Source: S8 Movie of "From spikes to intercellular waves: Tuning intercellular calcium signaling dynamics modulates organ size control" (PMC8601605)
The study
The authors combine a computer model with live imaging of third-instar Drosophila wing discs, the larval tissue that becomes the adult wing. They ask how calcium activity in single cells, and gap junctions between cells, relate to calcium patterns across the tissue and to organ size.

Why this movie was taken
It is one of a set of example movies of calcium activity in discs, some cultured outside the animal (ex vivo) and some in vivo. This one is in vivo. Genotype nub-Gal4>UAS-GCaMP6f: nub-Gal4 drives the calcium sensor GCaMP6f in the wing disc pouch, and fluorescence rises when cytosolic calcium rises. No other genetic change or drug is given. Single greyscale panel; structures are not labelled, and the paper does not describe the in vivo mounting. The printed clock runs from 0 to 1200 s over 81 frames, so about 15 s apart. Scale bar 100 µm.

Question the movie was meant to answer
In a disc inside the larva, how does the calcium signal behave over space and time?

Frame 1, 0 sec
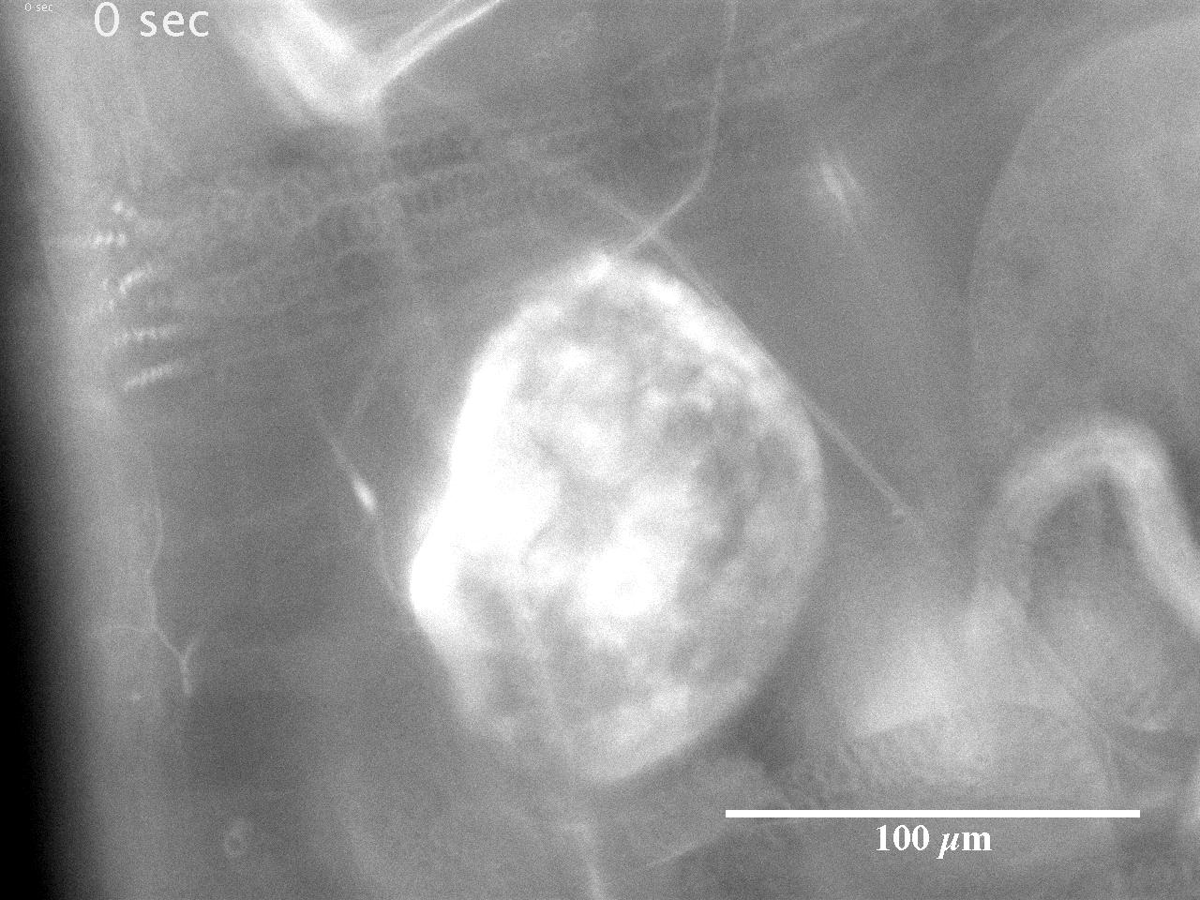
The wing disc pouch, the sheet of columnar epithelial cells that will form the wing blade, sits here inside the living larva as a rounded body about 100 by 125 µm. nub-Gal4 drives GCaMP6f in these cells, so it stands out from the dimmer surroundings: body wall, fine branching tubes that are probably tracheae, and looped tissue nearby, perhaps gut or Malpighian tubule.

From other work, disc cells raise cytosolic calcium when phospholipase C makes IP3, which opens IP3 receptors on the ER; SERCA pumps then refill the store. Gap junctions made of innexins let IP3 and calcium pass between neighbours, so a rise can stay in one cell, spread locally or travel as a wave. The movie asks which of these occurs while the larva's own hemolymph bathes the disc.

At 0 s calcium appears uneven across the pouch. A broad domain along one flank and another near the centre are brightest, each much larger than a single cell, while the opposite flank is dimmer and mottled. This suggests groups of coupled cells are elevated together. Tissue curvature, thickness or uneven sensor expression could also brighten the rim and flank, and one frame cannot show whether any domain is rising, falling or moving.

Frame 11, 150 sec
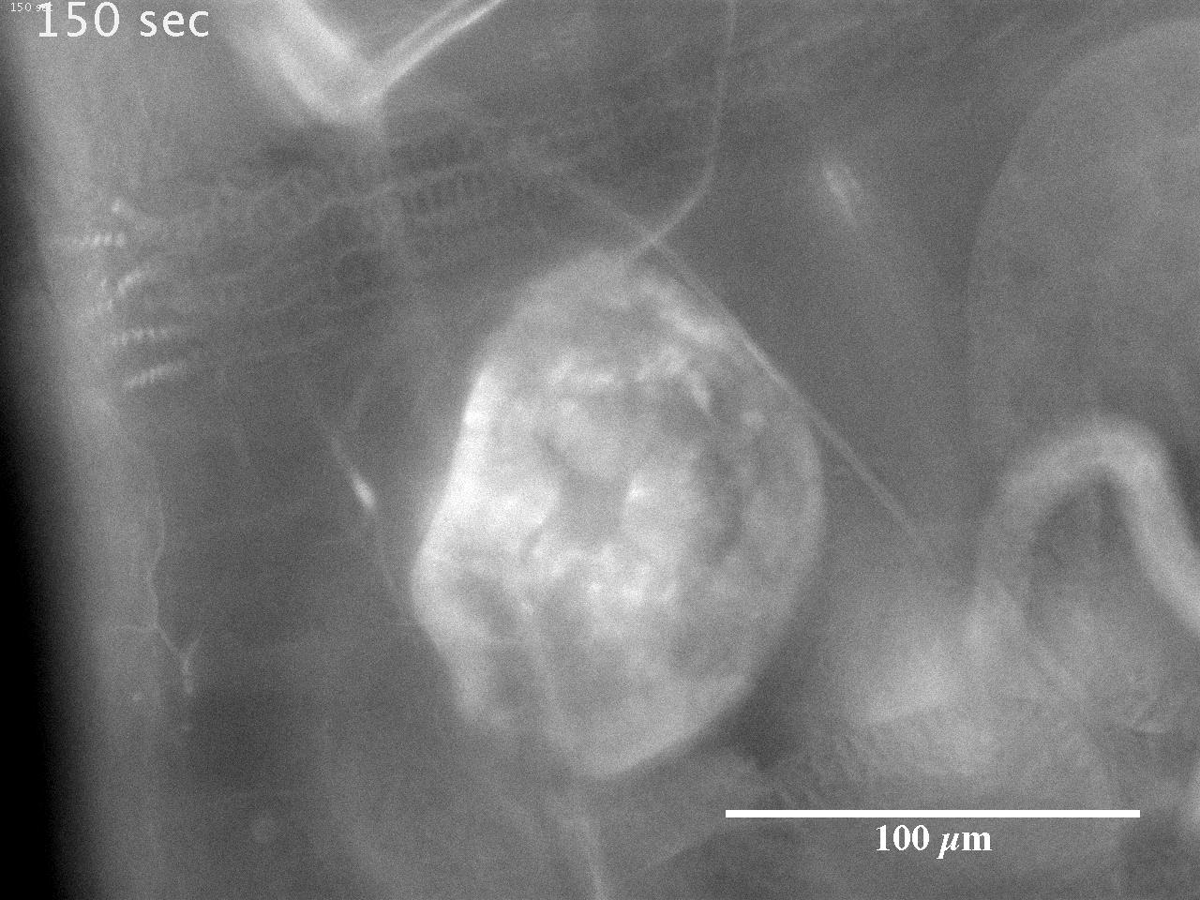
Small groups of pouch cells are raising and clearing calcium repeatedly, while no wave crosses the whole pouch. The activity is strongest near the pouch end touched by the thin tube: a streak about 40 µm long along the rim is bright at 30 s, a compact patch on the opposite side at 45 s, a cluster about 40 µm across inside the rim at 75 s, and irregular bands at 120 and 150 s. Each looks different 15 s later, so most rises last less than one sampling step.

The same sites refire quickly. Cells just above the dark central gap are bright at 30, 60, 90 and 120 s but dim at 45 and 105 s, and a rim patch facing away from the bright flank fires at 105 and 135 s but not between. Such brief, recurring rises fit IP3-driven release and SERCA refilling, with gap junctions probably recruiting only nearby cells. The sampling is too coarse to establish a spread direction.

The pouch dims gradually, but the surrounding tissue loses at least as much signal, so this is mostly changing illumination or background, not falling calcium. The flank domain keeps its excess over the surroundings, so I now read it as mostly tissue thickness, sensor level or sustained calcium.

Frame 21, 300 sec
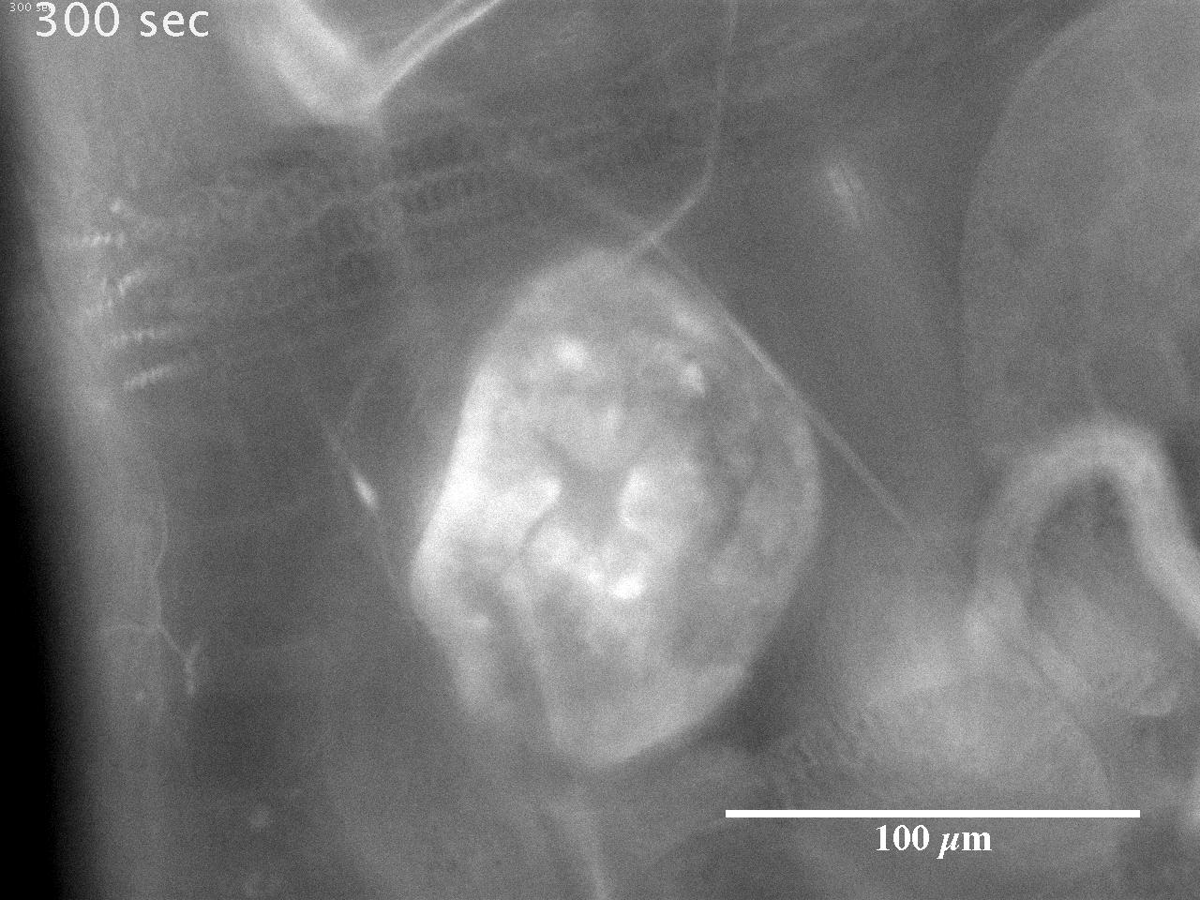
Pouch cells above the central gap are firing and clearing on nearly every second sample: they are bright at 165, 195, 225, 255 and 285 s and dim at 180, 210, 240 and 270 s. Each rise therefore ends within about 15 s and the cells are ready again within about 30 s, probably as SERCA refills the ER quickly. A true cycle shorter than 30 s could look the same at this sampling.

Below the gap, cells brighten over a wide area at 195 s, are partly active until 240 s, flare in a patch roughly 25 µm across at 255 s, largely clear by 270 s and fire again by 285 s. A patch that size spans many of the slender columnar cells, so gap junctions probably share the signal locally. At 300 s several foci stand out around the gap, including its edge facing the crease.

Toward the tube end, a broken band about 43 µm long at 180 s is gone by 195 s, when the cells above the gap light up. Those cells were also bright at 165 s, before the band, so the order suggests separate groups taking turns rather than inward spread. No wave crosses the tissue. The flank domain stays bright and the dark gap persists, probably as a fold or thinner region.

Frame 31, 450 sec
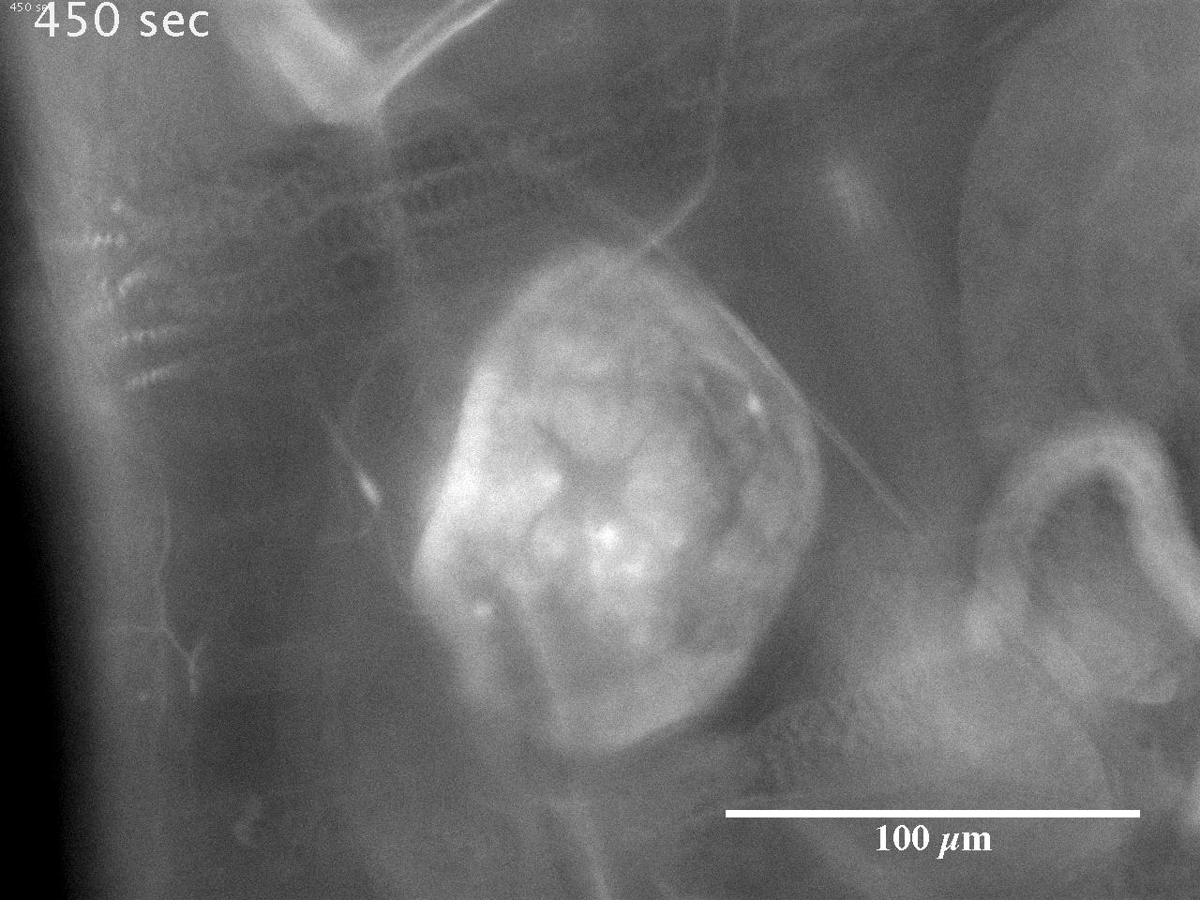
One pouch cell, or a tight group of a few, holds calcium high far longer than its neighbours. Beside the dark crease on the flank opposite the bright domain, a spot about 4-5 µm wide is faint at 315 s, intense from 345 to 420 s, weak at 435 s and gone by 450 s. A rise lasting nearly two minutes without visibly recruiting the surrounding cells suggests weak gap-junction coupling there, or sustained calcium entry or release. A dividing, stressed or dying cell could do this, but the movie cannot identify it. A second small spot, near the bright flank and away from the tube end, also stays up through 450 s. Another, about 20 µm from the first, is bright at 450 s at the end of a thin active streak along the rim, so it probably belongs to that rim group.

Elsewhere the brief clustered firing continues. Below the central gap, cells flare at 315, 360 and 435 s, with weaker activity between, and largely quieten by 450 s. Rim cells on the crease side fire at 315, 345, 390 and 420 s, and tube-end clusters at 330, 375 and 405 s. Long single-cell-sized rises and short multicellular transients therefore coexist in this disc, still without a pouch-wide wave.

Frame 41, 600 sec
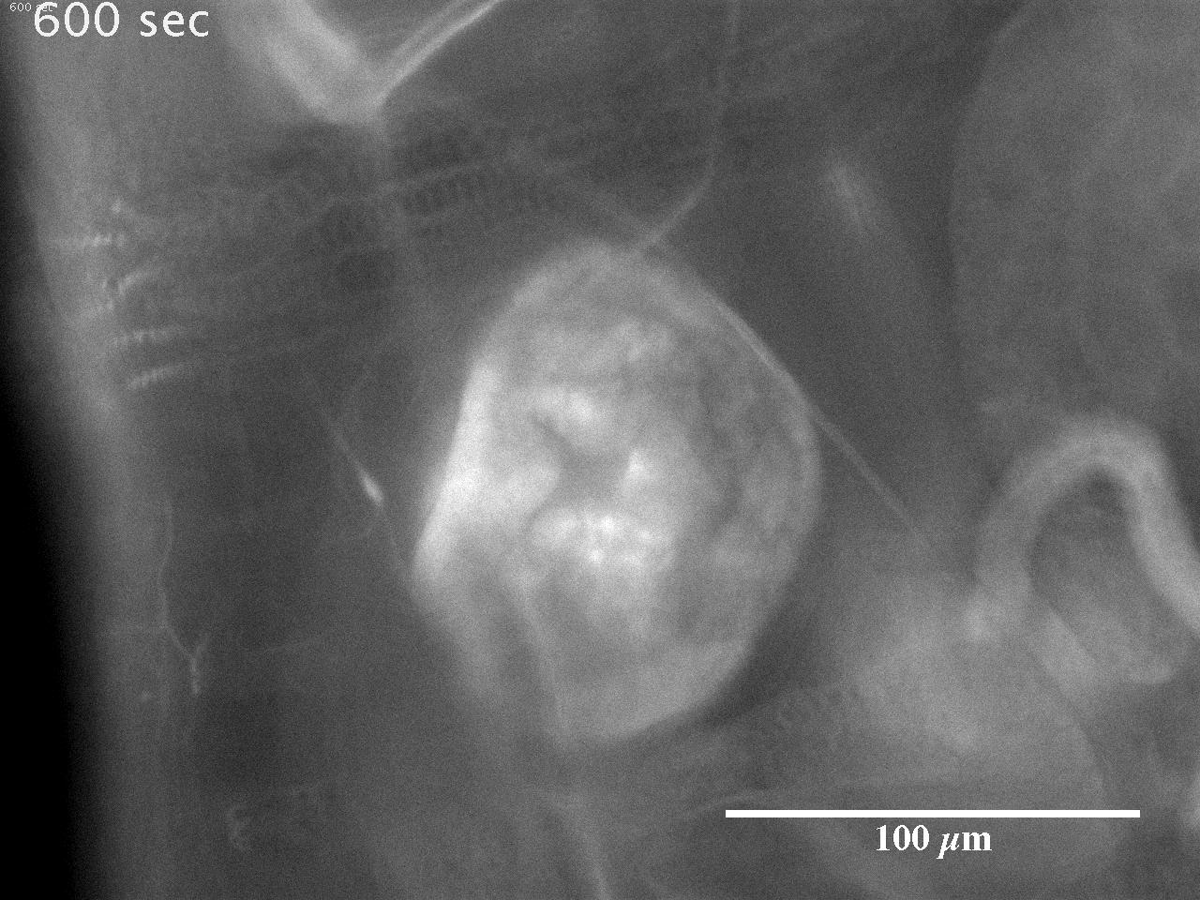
Neighbouring groups of pouch cells below the central gap now take turns firing. At 465 and 495 s the gap's edge facing the crease and a broken ring of cells are bright, while at 480 and 510 s compact patches between them light up instead. Through 585 s, the pattern 30 s later resembles the present one more than the pattern 15 s later does. The step from 480 to 495 s could be short-range spread at roughly 0.4 µm/s, but because the 495 s pattern was already there at 465 s, alternation explains it better. The groups may still be coupled: IP3 or calcium passing through gap junctions could trigger one set while the other refills its stores. By 600 s a band about 35 µm wide is active there. These cells recover their ability to release within about 30 s.

The tube-end cells brighten in a band about 30 µm long at 480 s and fade by 495 s, as cells above the gap light up. The cells above the gap had also fired at 465 s, so this order is no evidence for inward spread. The activity still stays local. The single-cell-sized signals visible at 450 s are gone by 480 s, without visible recruitment of neighbours; the rim spot returns faintly at 510 s.

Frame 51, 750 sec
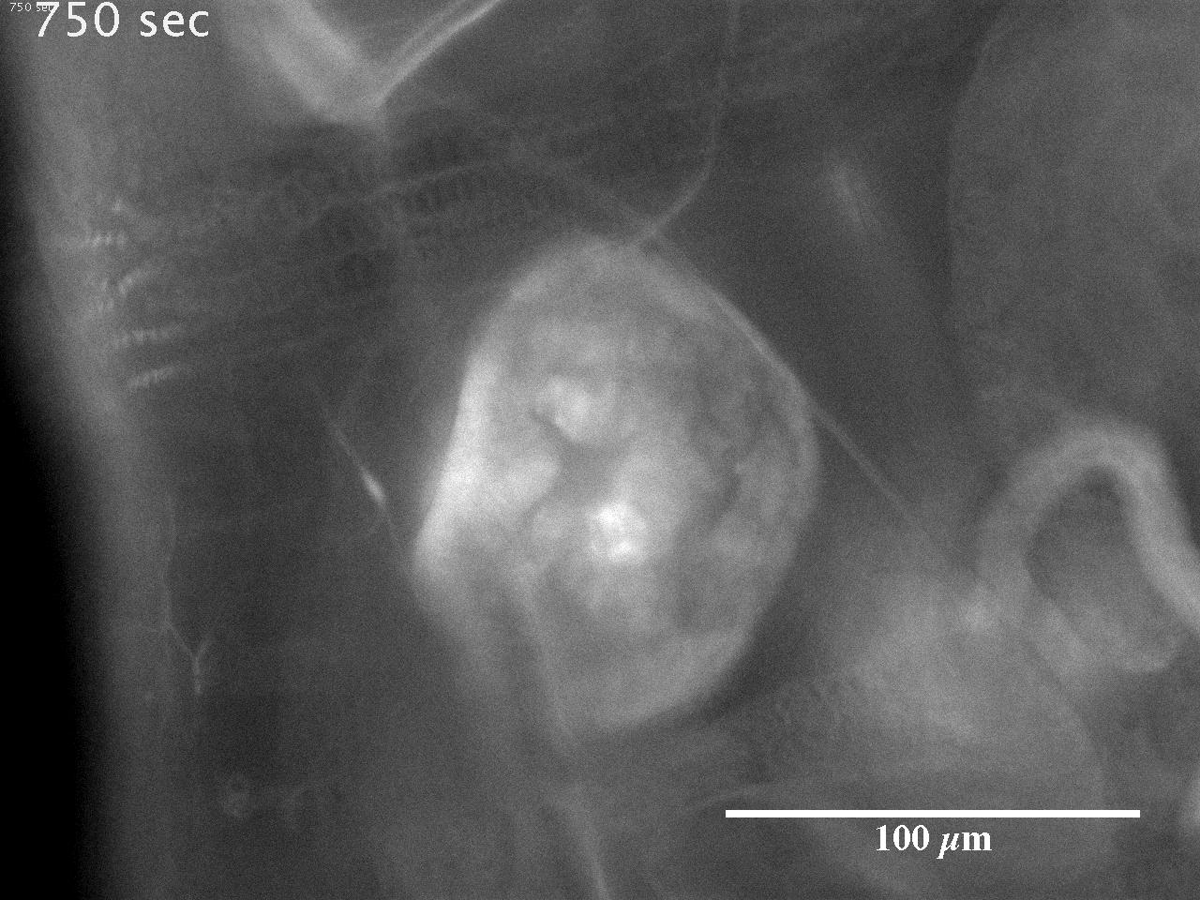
The pouch's active territory is contracting toward the central gap. Rim cells on the crease side, among the most active early on, fall almost silent after 630 s, and tube-end cells fire only weakly at 630-645 and 675 s. About 2% of the pouch is active at any sample, against about 7% in the first 150 s. Cells around the gap still flare strongly, so lost sensor signal alone cannot explain it, though the rim could have moved out of focus.

Below the gap, cells are bright at 615-630, 675, 705 and 750 s, the strongest an irregular patch about 25 µm wide at 705 s. Just before it, at 690 s, nearly the whole group has cleared, so calcium here is repeatedly released and reset, not sustained. Cells above the gap fire at 630, 675, 705-720 and 750 s and are dim at 615, 660, 690 and 735 s, a spacing of roughly 30-45 s.

A spot a few µm wide near the tube end appears at 630, 675 and 720 s, probably one repeatedly firing cell or small group. Another, on the far side of the crease, is bright at 615-630 s and gone by 645 s. Activity never crosses the whole pouch.

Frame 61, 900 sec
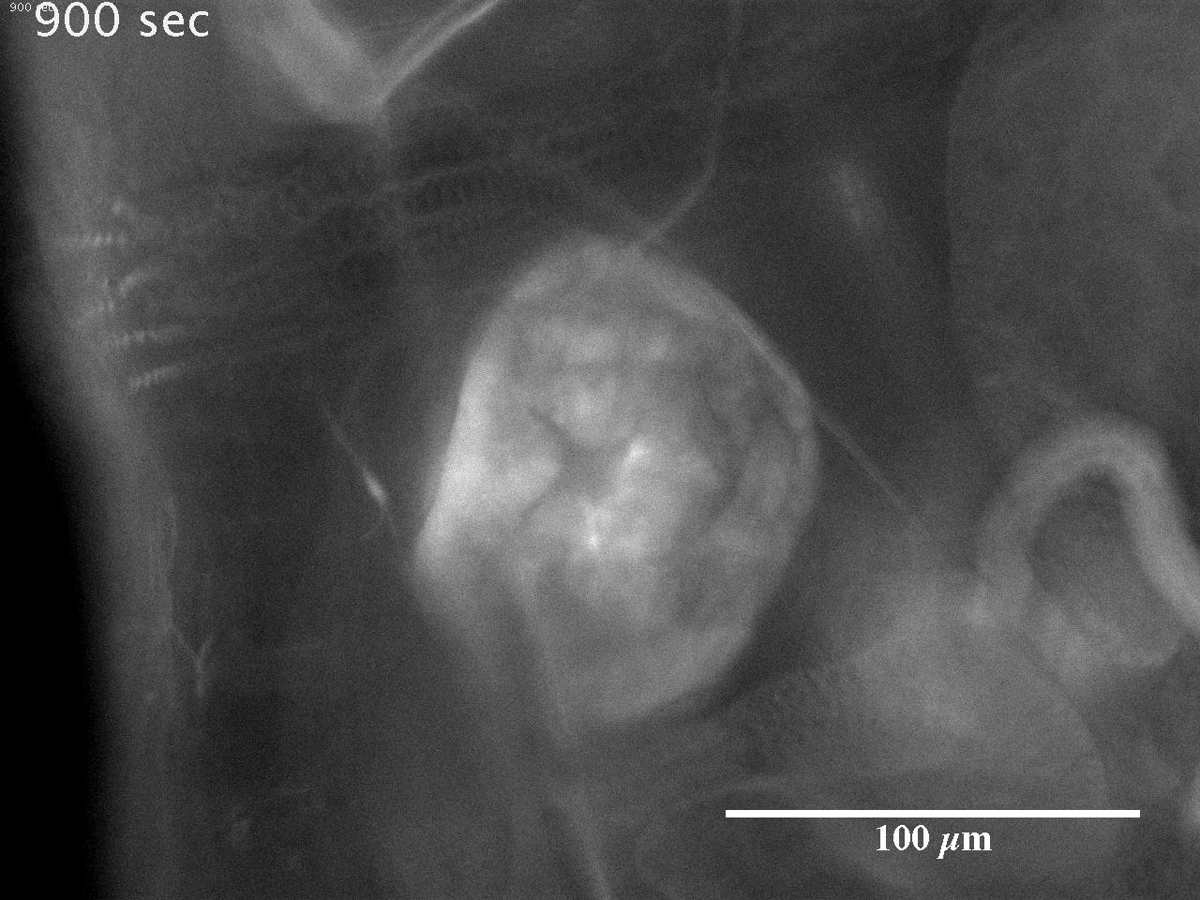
Pouch cells on opposite sides of the central gap fire out of step. Those below the gap and on its edge facing the crease are bright at 795 and 825 s, while those above it are bright at 780 and 810 s; at 810 s the group below is almost completely clear. The two sides therefore probably do not share one wave, although each may be coupled internally. The gap-edge site is a long-standing one, already active in earlier minutes, and it fires again at 855 and 900 s with dim samples between. It lies about 15-20 µm from the cluster below the gap, so gap junctions could link the two, although independent firing would look similar.

Below the gap, a patch at 840 s gives way at 855 s to activity along the group's far margin, with a dimmer interior. IP3 or calcium may be spreading outward while the first cells refill their stores and cannot yet release again, but neighbouring groups taking turns would look the same.

Cells above the gap fire more weakly by 855-900 s, and the tube end and rim stay almost silent. A spot beside the crease at 765-780 s, at the place that fired at 615-630 s, is gone by 795 s, without visibly recruiting its neighbours. No pouch-wide wave appears.

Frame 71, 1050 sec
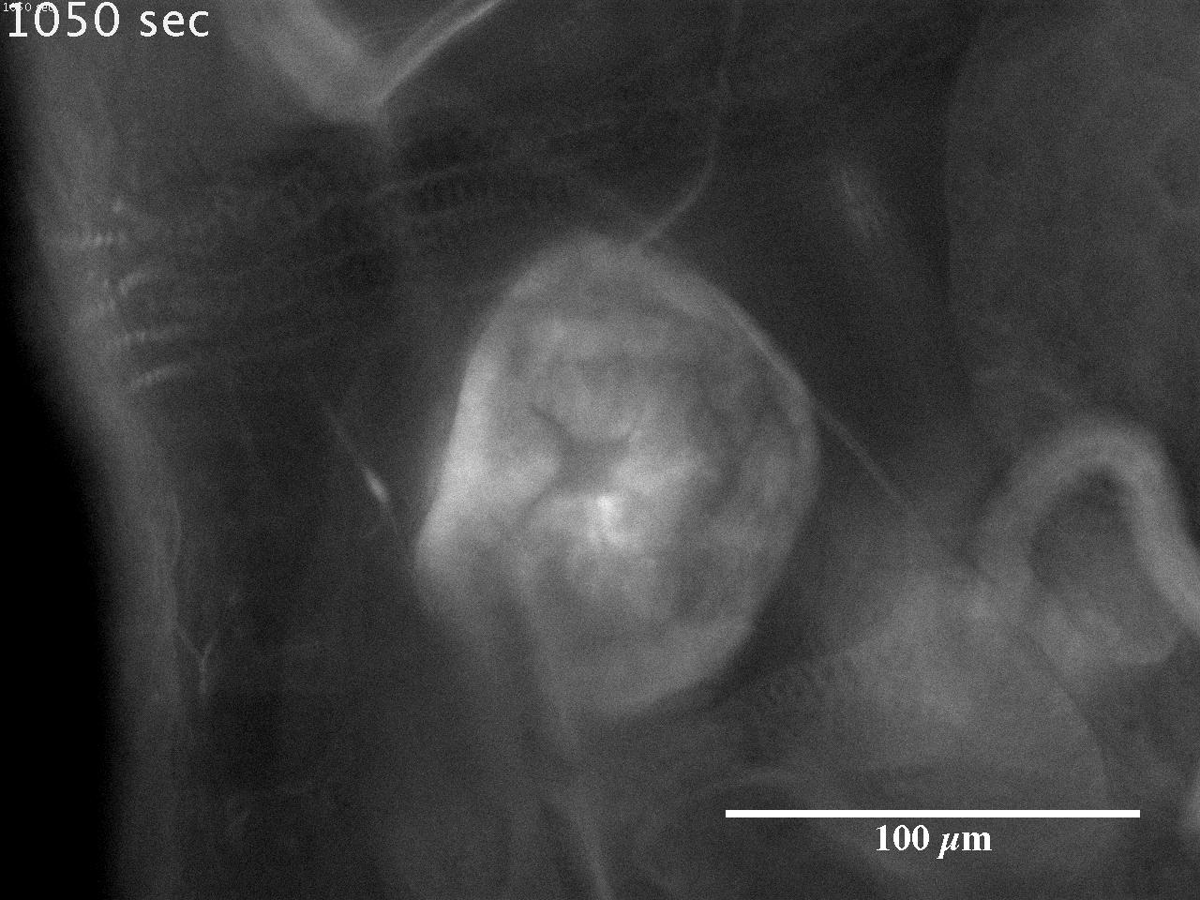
The pouch cells below the central gap stay active around a recurrent focus. This focus, a few µm wide at the gap's margin, is bright in the strong flare at 915 s and again at 930, 960-975, 1005-1020 and 1050 s, and weakens at 945, 990 and 1035 s, so it fires roughly every 45 s. These cells may have higher PLC activity, making more IP3, or a more excitable ER store; sustained calcium entry with repeated clearing could look similar.

A second focus about 11 µm away is bright at 930 s, and by 945 s activity lies along the group's far margin while the first focus dims. The largest flare, at 1005 s, spans about 30 µm and reaches the gap's edge, then breaks into separate foci by 1020 s. This fits local gap-junction recruitment followed by uneven clearance, though near-synchronous independent release is possible.

The gap-edge site fires at 930, 975, 1005 and 1035 s, and cells above the gap weakly at 930, 960, 990 and 1035 s. At 960 s a spot beside the crease lights up for one sample, where a cell had held calcium high between 315 and 435 s. If it is the same cell, it cleared its calcium and can still signal, which argues against dying. No pouch-wide wave appears.

